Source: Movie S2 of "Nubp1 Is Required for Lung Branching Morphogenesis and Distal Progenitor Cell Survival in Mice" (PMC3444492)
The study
The authors study Nubp1, which encodes a nucleotide binding protein, in mouse embryos carrying a mutation in the gene. To look at what the protein does inside cells, they lower its level with siRNA in A549 cells, a human lung epithelial cell line.

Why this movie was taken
It is the knock-down half of a pair; the other movie shows cells given a non-silencing control siRNA. The A549 cells here stably express GFP-Centrin (green), which marks centrioles and so shows the centrosomes; dimmer green also fills the cell bodies. They were transfected with 50 nM Nubp1-specific siRNA for 3 days. Live confocal imaging, 40x water objective, 37°C and 5% CO2, one image every 2 min; the file has 80 frames, so about 2 h 40 min if each frame is one time point. Single panel, with no printed clock or scale bar.

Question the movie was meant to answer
In cells treated with Nubp1 siRNA, how many GFP-Centrin spots are there, and how do they behave over time?

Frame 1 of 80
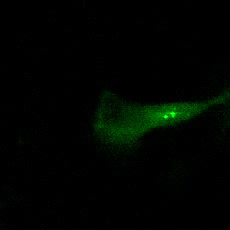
An interphase A549 cell holds its centrioles as a compact group, the core of the centrosome that organises its microtubules. Centrin sits inside each centriole, so GFP-Centrin gives a bright point per centriole, while the unbound pool dimly fills the cytoplasm. Normally a cell has two centrioles in G1; each templates one daughter in S phase, giving four, arranged as two pairs that separate to form the spindle poles at mitosis. Licensing limits this copying to once per cycle. In other cultured cells, lowering Nubp1, a P-loop NTPase, has been linked to extra centrosomes. This movie asks whether centriole number or cohesion goes wrong in lung epithelial cells after three days of siRNA.

The cell is stretched and attached, with a broad end and a long tapering process, so it is in interphase rather than rounded for mitosis. A dim oval in the broad end is probably the nucleus. Two bright foci lie close together behind it, in the brighter and probably thicker tapering part. The one nearer the process is irregular and may hold two unresolved centrioles, so the count is at least two and perhaps three or more. That range still fits a normal duplicating cell; excess cannot be claimed yet, and knock-down in this particular cell is assumed.

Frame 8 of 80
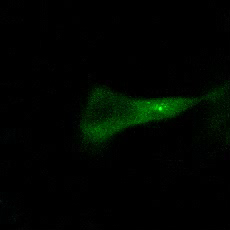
The centrioles keep changing their arrangement within one loose group over about 14 minutes. The two foci close into one clump, open again with a separate point toward the tapering process, then gather into a clump with a small point beside it. Now one bright focus remains among several fainter ones, one of them set apart toward the broad end. Building a centriole takes hours, so these changes probably reflect existing centrioles shifting, tilting or leaving the confocal plane rather than duplication or loss. Microtubule motors pull centrioles about, and weak linkage between them would allow this mixing. Splitting and rejoining of a centriole pair also occurs in unperturbed interphase cells of several human lines (PMC5918241), so movement alone is not a knock-down effect.

At least three points now seem resolvable, but four is normal after S phase, and the faintest could be GFP-Centrin aggregates or centriolar satellites.

The whole cell shifts toward its broad end, carrying the centrosome along, which suggests slow migration, though stage drift may contribute.

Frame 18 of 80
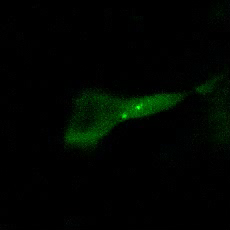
The centrioles no longer hold together as one loose group and now occupy two well-separated sites. The split comes within a single 2-minute interval: the bright focus vanishes from the tapering part, an equally bright one stands beside the nuclear region at the cell's edge, and only faint points remain behind. The main focus itself has therefore probably moved, pulled by microtubule motors, although one body leaving the confocal plane as another rose into it would look similar. Over the next 8 minutes a second focus brightens in the tapering part. The gap widens slowly, closes by almost half in 2 minutes, reopens and is narrowing again at the end, so the two sites seem to move independently rather than separating steadily.

By now each focus looks irregular, and the one in the tapering part has a small companion, so each may be a centriole pair. Four centrioles in two pairs would fit normal G2 separation, when the linker between centrosomes loosens; a wandering daughter centriole in G1 could also give two foci. Excess is still unproven, especially since most of the faint points seen earlier are gone.

The cell keeps advancing broad end first, its tapered rear following and its tail thinning, which supports migration.

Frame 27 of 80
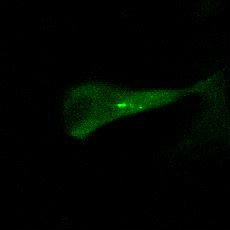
The two centriole groups drift together, part slightly and then almost merge, so their separation is reversible and does not look like steady movement toward spindle poles. Within about 6 minutes they come side by side near the nuclear region, open a modest gap for the next 8, and then close it in a single 2-minute step, leaving two bright foci that touch. Opposing microtubule forces on weakly linked groups could produce this, and transient splitting followed by rejoining is also known from unperturbed interphase cells (PMC5918241).

By the end, a close doublet lies nearest the nucleus, with a smaller point now split off toward the tapering rear and a very faint one between. The doublet is most simply the two former groups lying together, rather than one pair turning so that both centrioles resolve. I count at least three points, perhaps four, although motion during the scan could stretch a single focus. Four still fits one normal duplication, and the change is too fast for new centriole assembly.

The broad end stops advancing and draws back slightly while its shape is remodelled, so migration has probably paused.

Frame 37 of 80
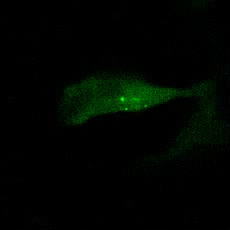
The cell keeps one bright centriole site behind its nuclear region, probably the main centrosome, while other points move around it. The site is not fixed: as the close doublet opens, within about 2 minutes, the bright focus jumps forward and is back by 6, and only then holds its place. At about 8 minutes a second focus nearly as bright stands beside it toward the tail; it moves off tailward and is gone by 12. Such quick reshuffling suggests motor-driven transport plus passage through the confocal plane, not centriole assembly or destruction.

One small point is more persistent. In most frames it, or a succession of similar bodies, lies along one edge of the cell beside the main focus, creeping tailward early on. By the end four sites are discernible: the main focus, a blurred streak beside it and two points along that edge. If the main focus holds a pair, the total would exceed four, hinting at excess, but centrin aggregates or satellites could supply the faint points. This scatter weakens my reading of two tidy pairs separating in G2.

The cell body shortens and thickens behind the nucleus, yet stays elongated and attached, with no mitotic rounding.

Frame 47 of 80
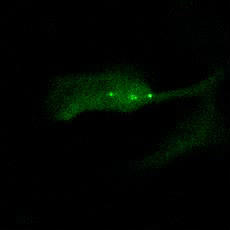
The GFP-Centrin foci now spread over three sites along the cell's axis, which strengthens the case for excess without proving it. One focus stays near the nuclear region throughout, while the group behind it switches within a few minutes between a single clump, separate points and a close doublet; about 8 to 10 minutes in, four points are resolvable. In the last 2 minutes a bright point turns up at the neck of the tail, about a fifth of the cell-body length behind the middle group. That group loses its brightest spot at the same moment, yet still shows at least two points. The neck point has therefore probably left the middle group along microtubules, though it could have risen into focus, and an aggregate is possible. The count is at least four, probably five. The front focus was itself stretched or doubled at times, so it may hide a pair, though motion during the scan could mimic this.

The rear of the cell body also bulges and draws up to a sharp neck, leaving a thin, still attached tail. Actomyosin contraction probably drives this. The broad end moves forward again, but the neighbouring cell shifts in much the same way, so drift may share in that. The long tail and spread front argue against mitotic rounding.

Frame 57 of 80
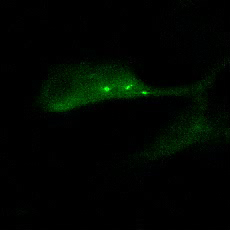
The cell sustains at least three separate GFP-Centrin sites for about 20 minutes, so the scatter is not a passing rearrangement. The tail focus slips past the neck into the process within about 2 minutes, stays there for a few minutes and then comes back to the neck. A body simply stuck in the tail would be left further behind as the cell creeps forward, yet this one moves inward faster than the front advances, so something pulls it, probably motors on microtubules, perhaps helped by contraction of the rear.

The middle group keeps reshuffling, and from about 6 to 16 minutes I count five points in most frames: the front focus, two in the middle, the tail focus and a fainter one whose place changes. That exceeds the four of a normal duplicated cell, so there are probably more centrin-positive bodies than one duplication gives, with poor cohesion. The persistent bright foci are the best centriole candidates; the faint fifth could still be a centrin aggregate or satellite, and without it the count falls to about four, unless a bright focus hides a pair.

The rear bulge smooths into a taper as the body creeps forward on its attached tail, still without mitotic rounding.

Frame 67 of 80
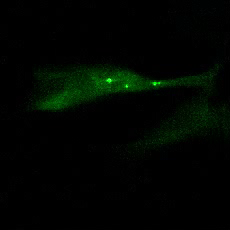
The GFP-Centrin foci behind the nucleus regroup and then disperse again, which adds to the evidence for excess centrioles with poor cohesion. Within about 6 minutes the middle and tail groups draw into a short row of about four points, with the front focus apart. By 8 minutes the row is opening again and a faint point shows ahead of the front focus, on its nuclear side. By 14 to 16 minutes about six are resolvable: the front focus, a middle pair, one at the neck with a companion in the tail, and a faint one at the cell's edge. Over the last 6 minutes the neck point and its companion slide into the tail and close up on each other, so only four foci remain clear at 20 minutes, two of them touching in the tail. Because these two came together from a distance, their closeness does not make them a mother and daughter built as a pair.

The front focus dims and recovers within about 6 minutes, probably by leaving the confocal plane, so each count is probably a minimum for centrin-positive bodies, and brightness alone does not identify a centriole. Satellites or aggregates remain possible. Mixing in the row means the tail focus cannot be traced as one body.

The cell lengthens, its front creeping forward while the tail stays attached, still in interphase form.

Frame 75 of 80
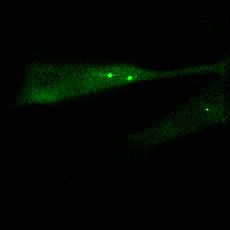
The two tail bodies first part in opposite directions before everything gathers inward. The doublet opens within about 2 minutes; by 4 one point has moved back toward the neck while the other has gone further out along the tail, leaving a gap of about a fifth of the cell-body length. The outer one then runs back toward the body, much of the way in a single 2-minute interval. Opposite movements followed by a quick return point to two-way motor transport along microtubules, not passive dragging, and show that the two were not tightly joined.

About five points are resolvable at 6 and again at 12 minutes; by 14 the rear ones lie behind the nuclear region as a bright focus with a small companion, and by 16 only two foci remain. The enlarged rear focus suggests clustering, though some points may have left the confocal plane. Two foci therefore need not mean two centrioles. Dynein may do the inward hauling, but it is known to carry centriolar satellites inward too (PMC6551722), so excess centrioles remain likely but unproven.

The neighbouring cell now shows one or two points, too few and too briefly seen to compare. The main cell stays elongated, its tail thinning.

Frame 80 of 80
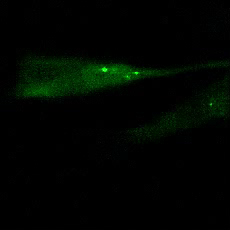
The two compact foci come apart again, which supports the reading that they were clusters rather than two single centrioles. The rear focus becomes double within about 2 minutes, closes up, and by 10 minutes has given a fainter point and a brighter one back at the neck of the tail. The front focus shows a faint companion on its tail side from about 4 to 8 minutes. Both foci are also clearly broader than the single point in the neighbouring cell, up to about twice its width, as expected if each holds more than one body, although blur in this thicker region could add to it. Three points are clear at the end, perhaps four with a faint patch behind the front focus. Gathering therefore lasts only minutes, as expected if motors pull weakly linked bodies along microtubules.

Over the whole movie, this cell reaches five or six centrin-positive bodies without entering mitosis. That fits excess centrioles with poor cohesion after Nubp1 knock-down, but satellites or aggregates remain possible, since expressing GFP-tagged centrin can by itself give extra foci (reviewed in PMC3698172), and how the extras arose was not seen. The neighbour keeps one steady point, though its knock-down level and other focal planes are unknown, so the control cells are the proper comparison.

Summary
Centrin sits inside centrioles, so GFP-Centrin shows how many a cell may hold and how well they stay together. Normally copying once per cycle takes two centrioles to four, while linkers and microtubule forces keep them grouped or separate them. This elongated interphase A549 cell began with two close foci, one perhaps unresolved centrioles (0 min). At about 16 min the group split within one 2-minute interval; the two sites then moved apart and together, and all but merged at 50 min. From about 54 to 72 min a bright focus persisted behind the nuclear region, fairly steady after an early jump, while a second bright focus and weaker points came and went. By 92 min the foci spanned three sites, reaching the neck of the tail. Five points were present in most frames from 98 to 108 min and about six around 126–128 min. Two tail bodies moved in opposite directions at 136 min, then all gathered into two compact foci by 148 min and reopened to at least three by 158 min. Motors pulling weakly linked bodies along microtubules would explain this speed. The cell crept broad end first, with its tail attached, and never rounded for mitosis.

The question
The movie answers partly. Mostly one or two foci are resolvable in the first 50 minutes; after about 80 minutes the count is usually three to five, briefly six, and the foci repeatedly scatter and regroup within minutes. Frame 18 shows two sites; frame 47 at least four points; frame 67 four clear ones; frame 80 three or four. The highest counts came around frames 50–55 and 64–65. The single cell in the control movie looks different: over 51 frames its centrin stays one compact group, usually resolving as two foci, which part only to a modest gap near the end and never scatter through the cell. More than four suggests excess centrioles with poor cohesion. Satellites or aggregates could supply some points: extra centrin foci have been reported on expressing GFP-tagged centrin and, in A549 cells, after DNA damage (reviewed in PMC3698172). Others may lie outside the confocal plane. No focus was seen to form by duplication. One main cell, with knock-down assumed, against one control cell cannot establish the effect of Nubp1.

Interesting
1. One focus stays behind the nuclear region while others roam, and it is broader than a single point. It may contain a mother centriole anchoring microtubules; the mother has been described as steadier than the daughter in G1 in other cells. Moderately sure of the behaviour, unsure of identity, because foci sometimes mix. Test: live imaging in z-stacks with a mother-appendage marker such as Cep164, plus microtubules.

2. Bodies enter the tail, move both ways in it, then gather inward within minutes. Centriole pairs split and rejoin in unperturbed human lines too (PMC5918241), so the number and range matter more than movement itself. In RPE1 cells without the C-Nap1 linker, microtubules but not dynein keep centrosomes near each other (PMC4441491), whereas dynein carries satellites inward (PMC6551722). Fairly sure they move; the motor is a guess. Test: brief dynein inhibition or nocodazole, then staining for γ-tubulin, CP110 and PCM1 to separate centrioles from satellites.

3. NUBP1 also helps build iron-sulphur clusters, and the proteins served by that pathway include the DNA enzymes POLD1 and DNA2 (PMC9243173). Extra centrin foci might therefore follow DNA damage rather than a direct centrosome role. This is a guess; nothing here reports damage. Test: stain knock-down, control and rescued cells for γH2AX with centrin and CP110. The cell's slow creep is less informative: it advances in the last 45 minutes while its neighbour hardly shifts along that axis, but sideways movement is shared by both and may be stage drift.

